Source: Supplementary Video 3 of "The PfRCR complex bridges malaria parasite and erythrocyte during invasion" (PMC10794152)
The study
The authors examine the structure of PfRCR (PfRH5, PfCyRPA, PfRIPR) and its role when Plasmodium falciparum merozoites meet human erythrocytes. One earlier proposal was that PfRH5 opens, inserts into the erythrocyte membrane and forms a pore.

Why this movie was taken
It tests parasites carrying cysteine-locked PfRH5 (PfRH5 CL), with two added disulfide bonds designed to hold its two halves together; a companion movie shows wild type. Purified schizonts were mixed with erythrocytes preloaded with Fluo-4AM, a calcium dye (green, brighter when calcium rises), and filmed live at 37 °C with a 60x objective. Left panel: apparently transmitted light with green overlaid; right panel: green fluorescence alone (inferred from the frames). Green display scaling may not be constant. One frame per second; printed clock 0 to 94 s. Scale bar 5 µm. Red arrows were added by the authors to mark events.

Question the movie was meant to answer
What happens between these merozoites and the erythrocytes, and does erythrocyte calcium signal change, where and when?

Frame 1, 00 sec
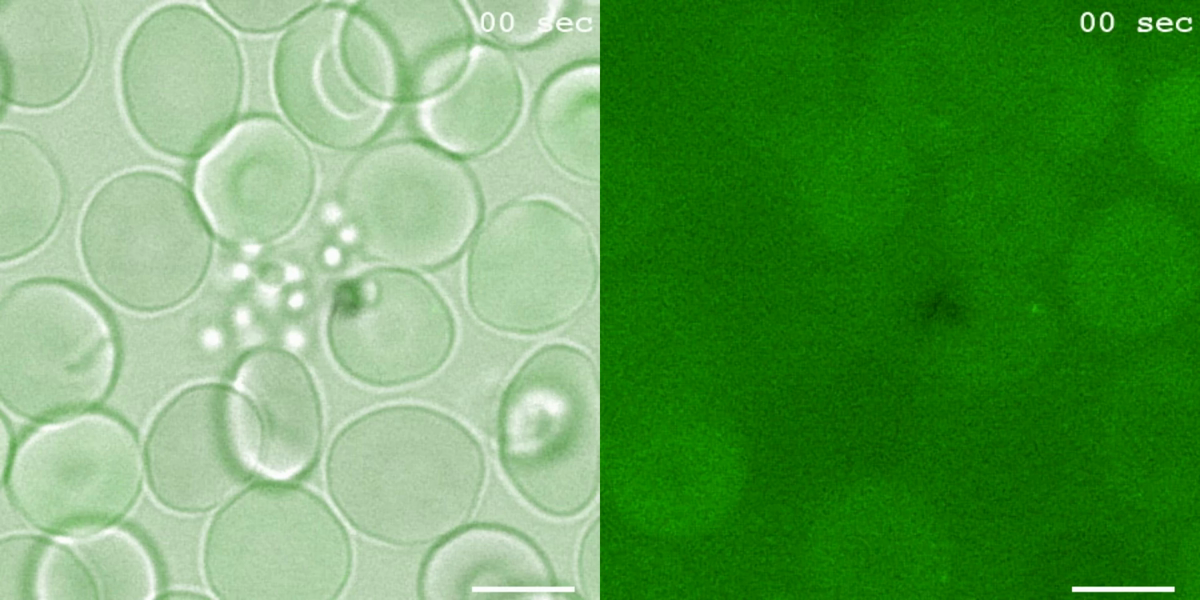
A schizont has probably just ruptured: roughly a dozen merozoites, each a refractile body of about 1-2 µm, lie loosely clustered among intact erythrocytes. The dark haemozoin overlapping the edge of one neighbouring erythrocyte is probably the residual body left by the parent parasite, although a parasite inside that cell cannot be excluded from one frame.

Free merozoites soon lose their ability to invade. In other work, they attach, deform the erythrocyte and turn their apex toward its membrane. PfRH5, held at the parasite surface with PfCyRPA and PfRIPR, then binds basigin, and a calcium rise often appears at the contact before the moving junction forms and the parasite enters. The erythrocyte may later become spiky (echinocytosis).

Erythrocytes keep cytosolic calcium very low, so Fluo-4 should readily report an influx. If that signal requires PfRH5 to open into a pore, locking its halves together should abolish it; a signal with effectively locked PfRH5 would argue against that requirement.

At present, several merozoites lie against or close to erythrocytes, but none is visibly indenting or entering one. Fluo-4 is dim, with modest cell-to-cell differences that probably reflect loading or focus, and no contact-site signal stands out. The erythrocytes around the cluster remain smooth-edged, giving a pre-invasion baseline.

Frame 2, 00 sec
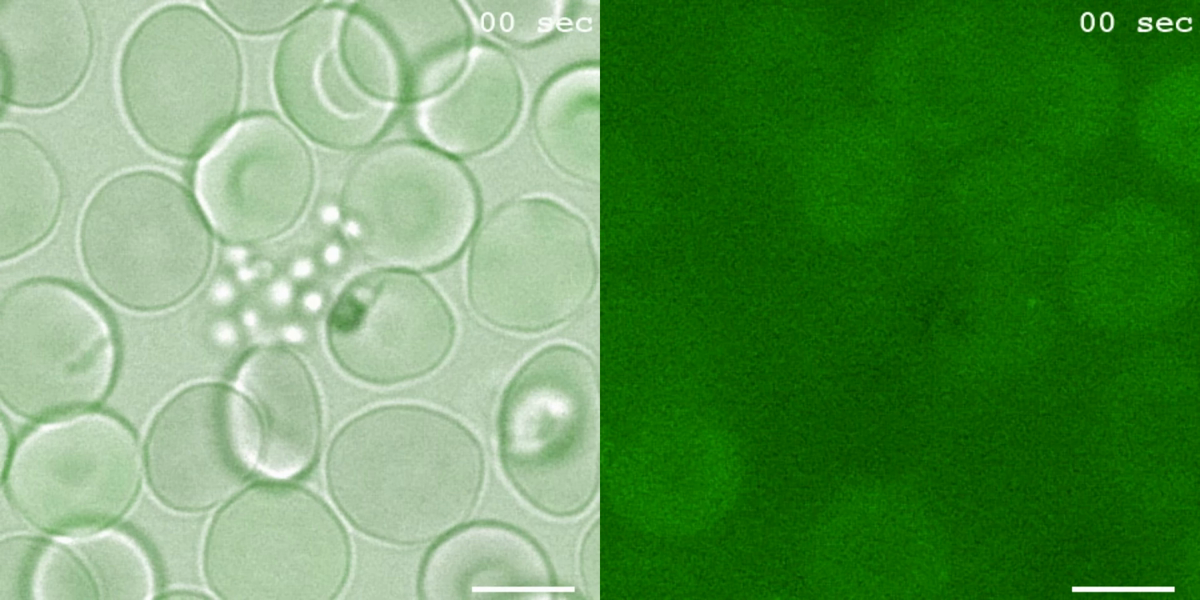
The merozoites are still dispersing and sampling their surroundings, and one erythrocyte may already be responding. In the haemozoin-associated cell, a dark, straight crease now runs from the pigment past a pale body about 1 µm across, where a moment earlier there was only a pale ringed spot. A merozoite pressing on this membrane is the likeliest cause, although the residual body could also dimple it.

Elsewhere, merozoites in the middle of the cluster have rearranged by about a micrometre while the erythrocytes barely moved, so bulk flow is unlikely; Brownian motion could explain this for bodies so small. The three merozoites nearest the erythrocyte on the cluster's far side hardly shifted, so some may be tethered by weak surface adhesion, although two frames cannot prove attachment.

Fluo-4 shows no local rise beside any merozoite. The faint spot over the haemozoin-associated erythrocyte was already present, lies away from visible merozoites, and is not brightening. Proximity and this first crease have therefore not yet produced a detectable calcium influx. The haemozoin at the cell's edge still fits either an adherent residual body or an internal parasite.

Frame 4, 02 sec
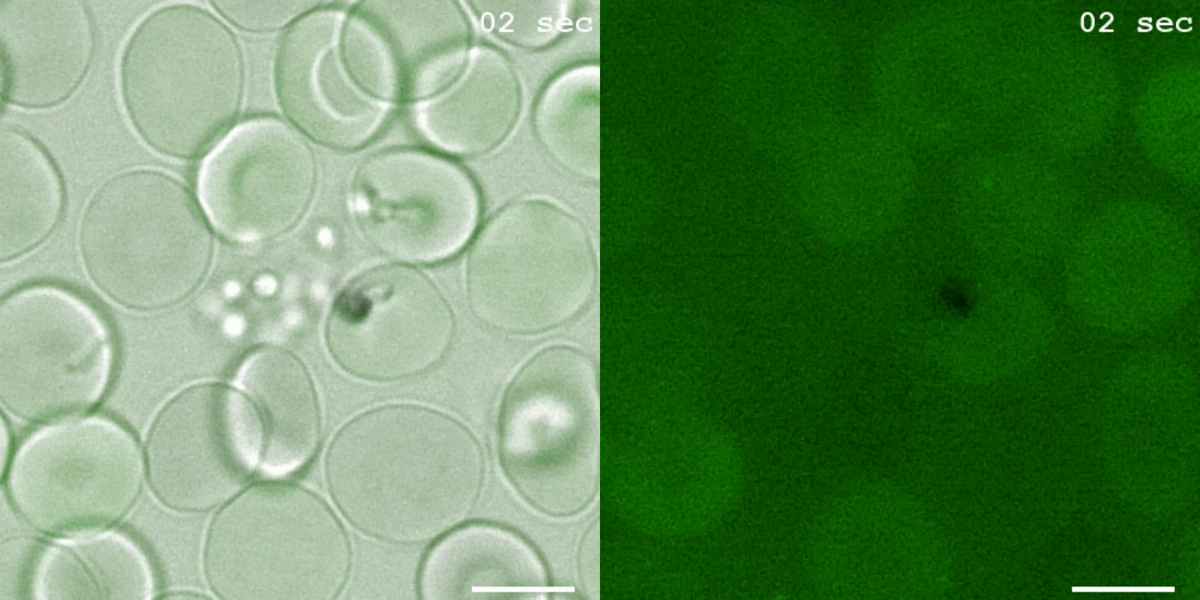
A merozoite at the cluster's far side has engaged an erythrocyte and is strongly deforming it, the most vigorous pre-invasion step so far. By 1 s, a curved fold appears beside a refractile body at the edge of this previously smooth cell. By 2 s, dark creases run inward from that contact and the cell outline has contracted. Most neighbouring erythrocytes keep their shapes, which argues against flow or a field-wide focus shift. The haemozoin-associated cell is the exception: its small crease persists and by 2 s curls around the pale body beside the pigment, so a second, gentler deformation is probably under way there.

In other work, such deformation needs the parasite's actomyosin motor and surface ligands, and antibodies against PfRH5 or basigin block invasion without reducing it (PMC4344246). Locked PfRH5 would therefore not be expected to prevent it. One of the merozoites suspected earlier of tethering is probably responsible for the stronger deformation, though its path is uncertain.

Fluo-4 shows no contact-site rise, so membrane bending alone has not produced a detectable calcium influx. The darker patch over the haemozoin probably reflects pigment absorption or focus, not falling calcium. No parasite has visibly entered.

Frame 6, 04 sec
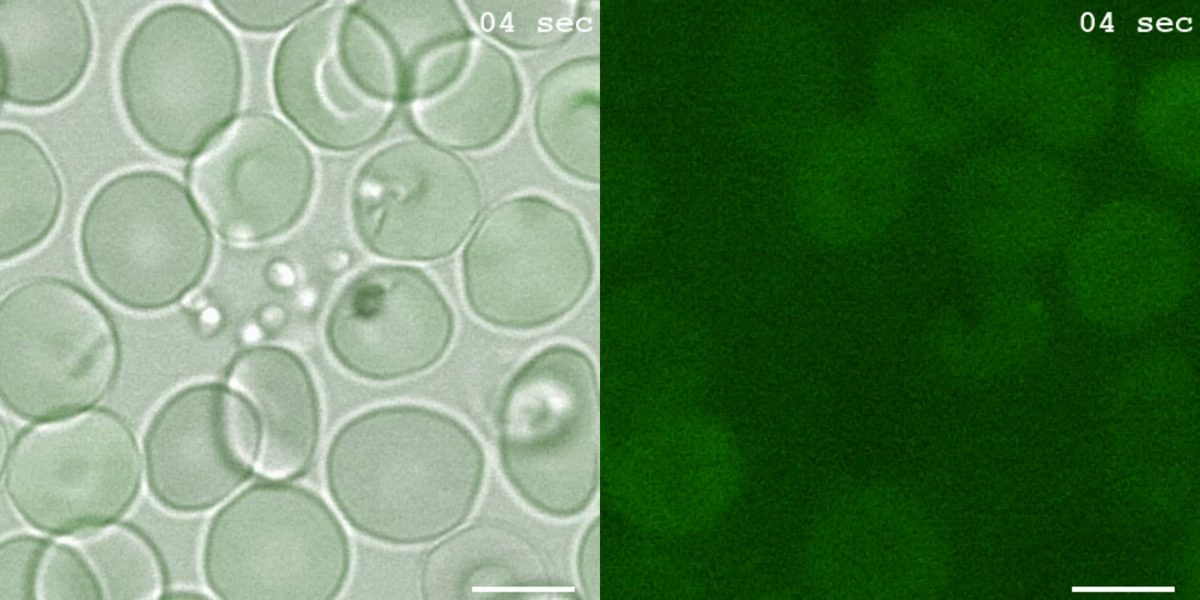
The merozoite is still deforming its erythrocyte, and the membrane response is being actively reshaped rather than held as one fixed dent. The long crease reaching the cell centre at 2 s shifts and breaks up, and by 4 s shorter creases fan from the refractile body in new directions. The cell outline has meanwhile become rounder, so the wider distortion has partly relaxed. This fits an adherent parasite pulling on membrane whose spectrin skeleton recoils elastically, with its actomyosin motor probably supplying the force. The crease beside the pigment in the haemozoin-associated cell also changes form from second to second, as expected if a merozoite is working there too.

The refractile body now overlaps the first erythrocyte just inside its outline, but it could be riding over or under the cell or sitting in a wrapped pocket, so this is not evidence of entry. Focus has shifted, so the contraction at 2 s may have been partly tilt or focus.

Other merozoites keep rearranging, and two now lie close to another erythrocyte without clearly indenting it. The Fluo-4 haze between the cells fades, probably by bleaching, while each cell keeps its brightness above that haze. No contact site or whole cell has risen, so several seconds of deformation have not yet produced detectable calcium influx.

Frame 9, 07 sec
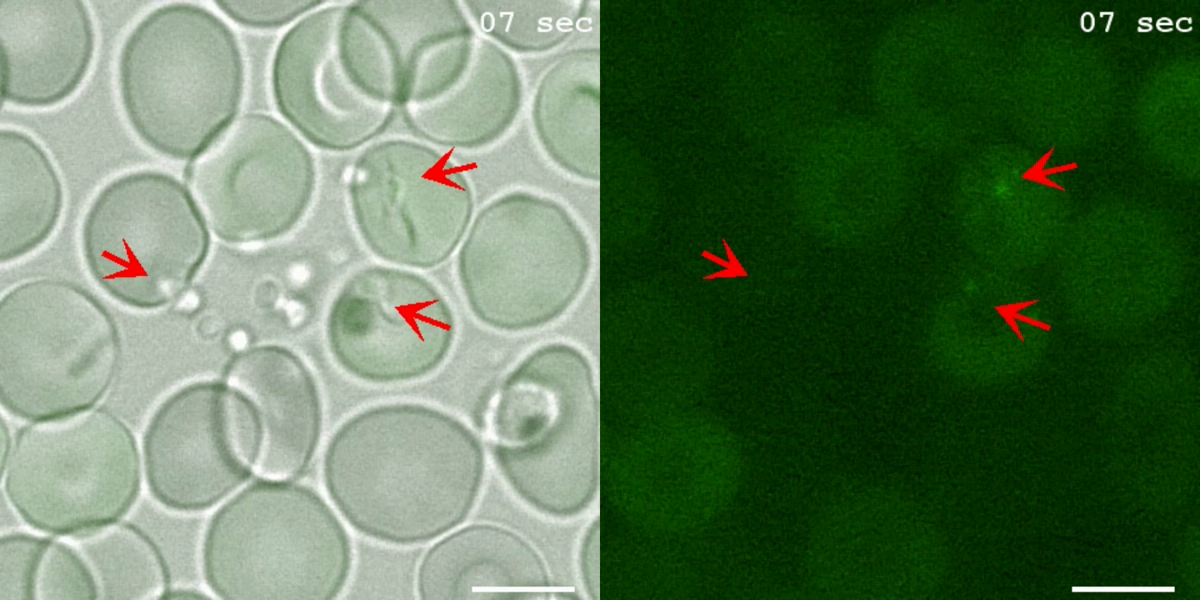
Calcium has begun to rise in two of the three erythrocytes now being worked on by merozoites, and it rises through the whole cell, not only at the contact. The haemozoin-associated erythrocyte, creased beside its pigment since the start, roughly doubles its Fluo-4 above the surroundings at 6 s. The cell engaged since 1-2 s follows at 7 s, brightening about 1.6-fold within one frame, while uncontacted neighbours barely change. Calcium has therefore probably entered and spread through the cytosol within about a second.

Soft foci appear in both cells at 7 s: one on the long creases of the first-engaged cell, about 2 µm from the refractile body at its edge, and a fainter one at the merozoite-facing rim of the haemozoin-associated cell, distinct from the older spot at its far side. They probably mark the apical contacts, but folded membrane stacking dye could mimic a focus, so persistence matters. It could not explain the cell-wide steps.

If the disulfides hold PfRH5 closed, these rises argue against an opening pore. The third arrowed erythrocyte is dented by a merozoite at its margin but shows no rise yet. Entry is not visible anywhere.

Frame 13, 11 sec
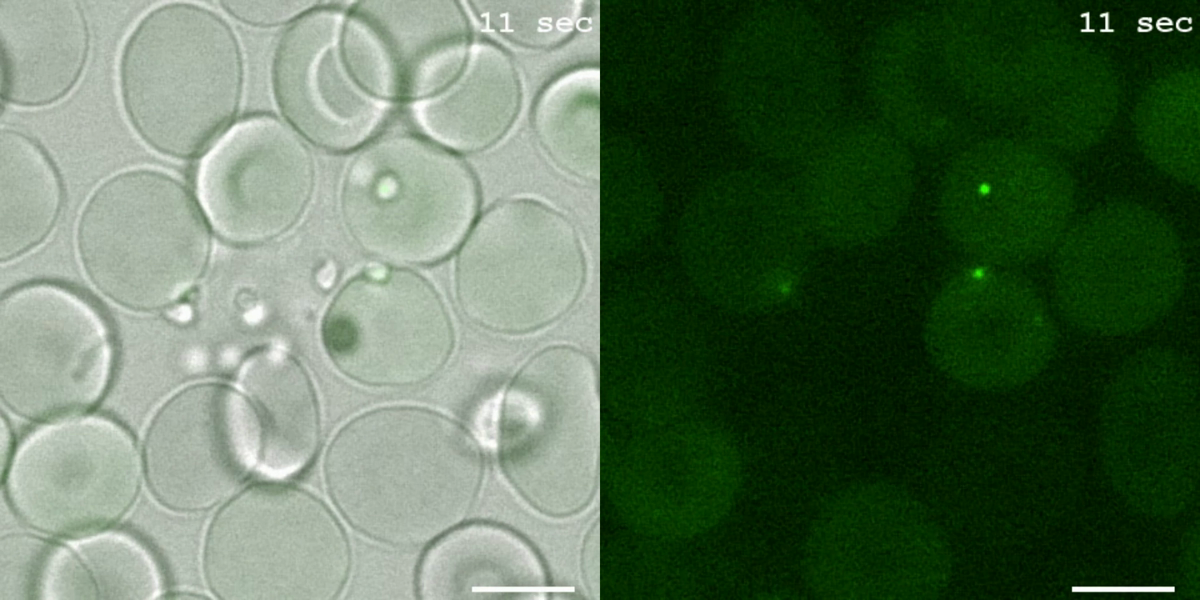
Three merozoites have now produced persistent Fluo-4 foci at their contacts, and all three host erythrocytes have also brightened throughout. The two foci suspected at 7 s become compact by 9 s and remain through 11 s. The third erythrocyte, until now close to background, brightens across its whole area at 9 s as a faint focus forms at its dented margin; the focus is clear at 10-11 s. The first two cells keep the higher cytosolic level they gained at 6-7 s, while uncontacted neighbours stay level. Because the first two foci outlast the creases, stacked dye in folded membrane is now unlikely.

The haemozoin-associated erythrocyte has rounded by 9 s and the first-engaged cell by 10 s, which fits deformation ending as tight apical attachment begins. In the first cell, a round refractile body coincides with the focus, whereas the edge body seen at 7 s is separate and going out of focus, so it is probably not the source.

Calcium probably enters at each contact and spreads quickly, while the compact focus persists because calcium or dye is trapped at the junction or in apical organelles. If the disulfides hold, PfRH5 opening is not required. Entry remains unproven.

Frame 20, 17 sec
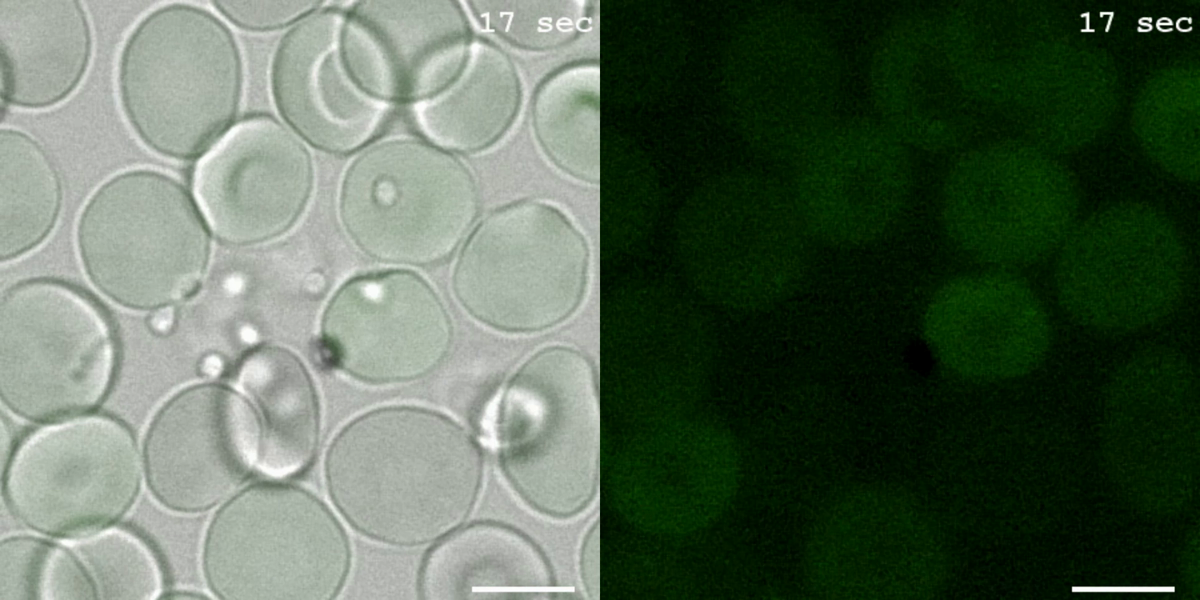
The three Fluo-4 foci are transient, but the cell-wide calcium signal is not: each focus fades while its host stays brighter than before contact. The first-engaged cell's focus weakens from 13 s, the haemozoin-associated cell's stays bright until about 15 s, and none is clear at 17 s. Focus shifts contribute, but the staggered loss suggests that each local signal ends separately. The first cell, level with its uninvolved right-hand neighbour before 7 s, is now about 1.5 times as bright, and the haemozoin-associated cell is at its brightest so far. Raised cytosolic calcium is the likeliest reason.

Entry is probably under way at two contacts. In the haemozoin-associated cell, the focus moves about 1 µm inward from the rim between 11 and 16 s, and the refractile body that straddled the rim then lies inside the outline. In the third cell, the parasite forms a dark plaque set into the rim at the focus, while another merozoite stays outside. Overlap above or below the cell remains possible. The first cell's round body stays put, seen face-on.

The haemozoin clears the erythrocyte outline at 15 s, so it belongs to an external residual body, not an internal parasite.

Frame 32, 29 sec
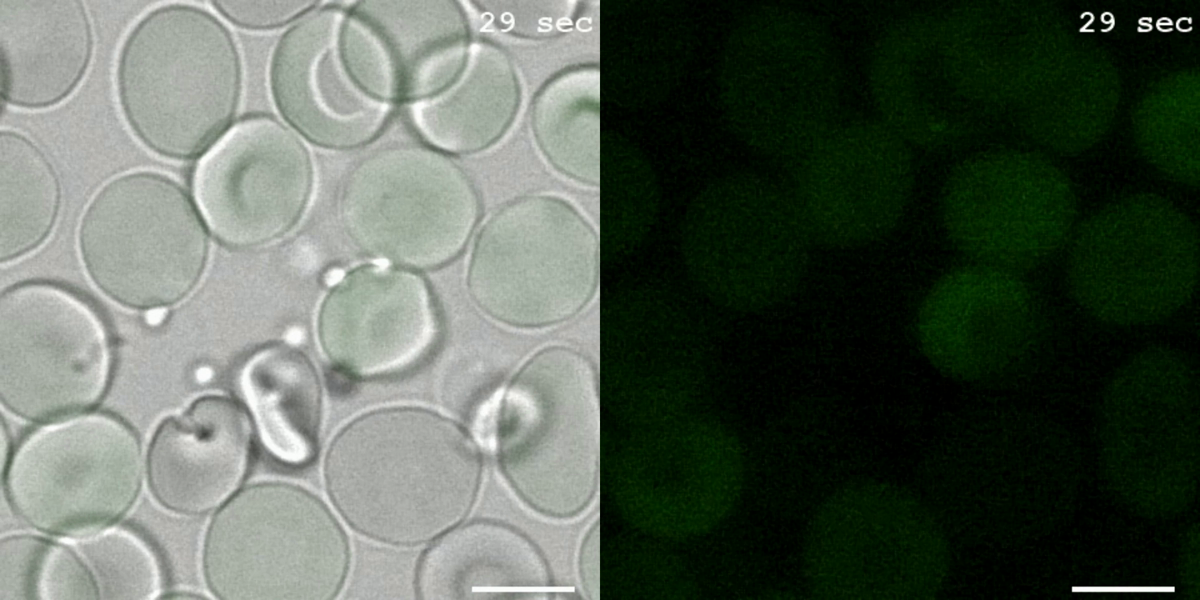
A second wave of engagement has begun while the earlier hosts keep their raised Fluo-4. A fourth erythrocyte, overlapping the oval cell beside the cluster, buckles at its merozoite-facing rim by 21 s. By 29 s it has a deep notch ending in a dark spot, and its outline has contracted. The oval cell folds strongly from about 27 s. Locked PfRH5 therefore still permits vigorous deformation. Neither cell shows a focus or whole-cell rise; the oval cell has no measurable Fluo-4, so its silence says little.

The third-engaged cell gives the clearest sign of entry so far. The plaque in its rim is replaced by a round body about 1 µm across, just inside a smooth outline by 20-22 s, while the second merozoite stays outside. Its Fluo-4 focus returns for one frame at 23 s, now about 1 µm further inside, and faintly again at 26-27 s. A merozoite moving into a vacuole would do this, though a position above or below the cell is not excluded.

The haemozoin-associated cell's refractile body straddles the rim again, which leaves its entry uncertain; a second merozoite reaches that rim by 27 s. The first-engaged cell's body shrinks to a dark spot and is gone by 29 s, which could be entry, detachment or defocus.

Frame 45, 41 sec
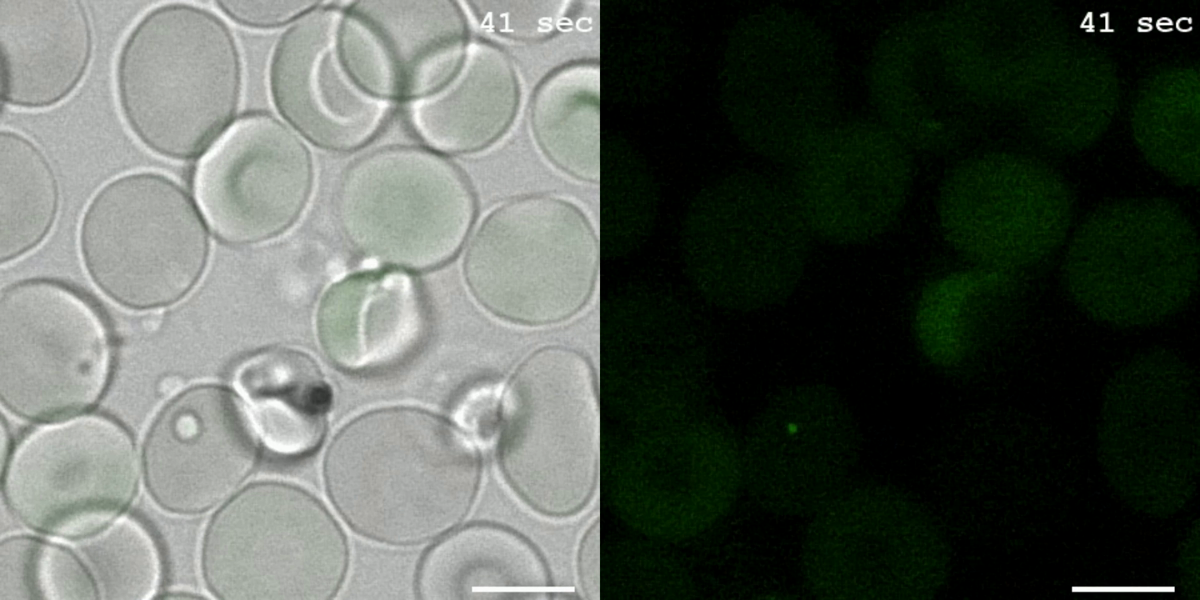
The fourth erythrocyte has moved from deformation to calcium entry, repeating the earlier sequence with locked PfRH5. Its deep notch changes into shifting folds from 30 s. Then its Fluo-4 rises across the whole cell at 35-36 s, roughly threefold above the surroundings, while neighbours stay level. A focus, absent at 35 s, is faint at 36 s, compact at 37 s and persists, and the cell is smooth and nearly round by 39 s. Even a dim erythrocyte can therefore report both signals. Calcium probably enters at the contact and spreads within about a second. If the disulfides hold, this is further evidence against the need for an opening pore.

By 39-41 s the focus coincides with a round body, about 1 µm across, well inside the outline. It is probably the merozoite entering or held in a membrane pocket, though it could lie above or below the cell. Another merozoite stays outside at the rim.

The haemozoin leaves its earlier erythrocyte and overlaps the still-folded oval cell by 35 s, supporting an external residual body. The earlier cell narrows along a sharp crease, its Fluo-4 confined to one side. Delayed calcium-driven shrinkage is possible, but renewed folding or tilt fits equally well; no spikes show.

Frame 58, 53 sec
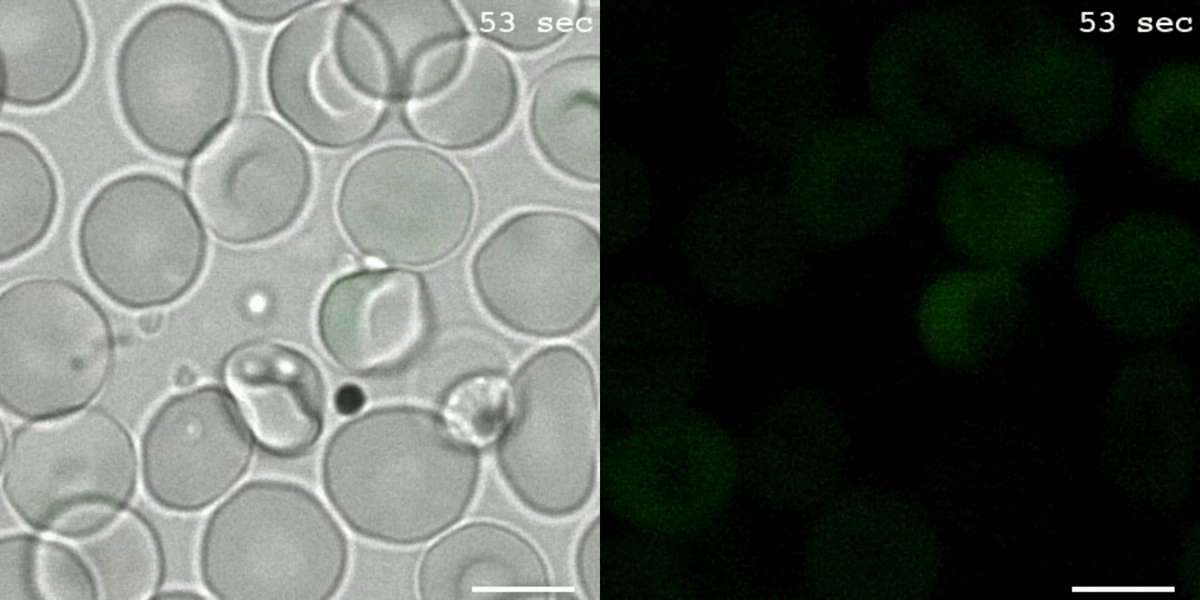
The fourth erythrocyte loses its local Fluo-4 focus but keeps its cell-wide rise. The focus weakens at 43 s, returns at 44-46 s, fades again from 47 s and is absent from 50 s. The brief dip looks like focus drift, but the later absence spans several focal positions, so the local signal has probably ended after roughly 10 s, close to the average of 11 s for punctate signals in wild-type invasions (PMC4344246). The rest of the cell, which brightened at 35-36 s, stays well above its earlier level through 53 s. Raised cytosolic calcium therefore outlasts the contact signal. The round body stays well inside the outline while fading and shrinking, which fits a merozoite settling in a vacuole, but defocus could do the same and internalisation is unproven. A second merozoite sits at the rim with at most a slight notch.

The oval cell has stayed folded for over 25 s without a focus or a cell-wide rise, but it shows no measurable Fluo-4, so its silence cannot separate deformation from calcium entry. The haemozoin body moves clear of it by 53 s, confirming that it is external. The narrowed, creased cell remains distorted with merozoites at its rim, its Fluo-4 still mostly one-sided; no spikes yet indicate echinocytosis.

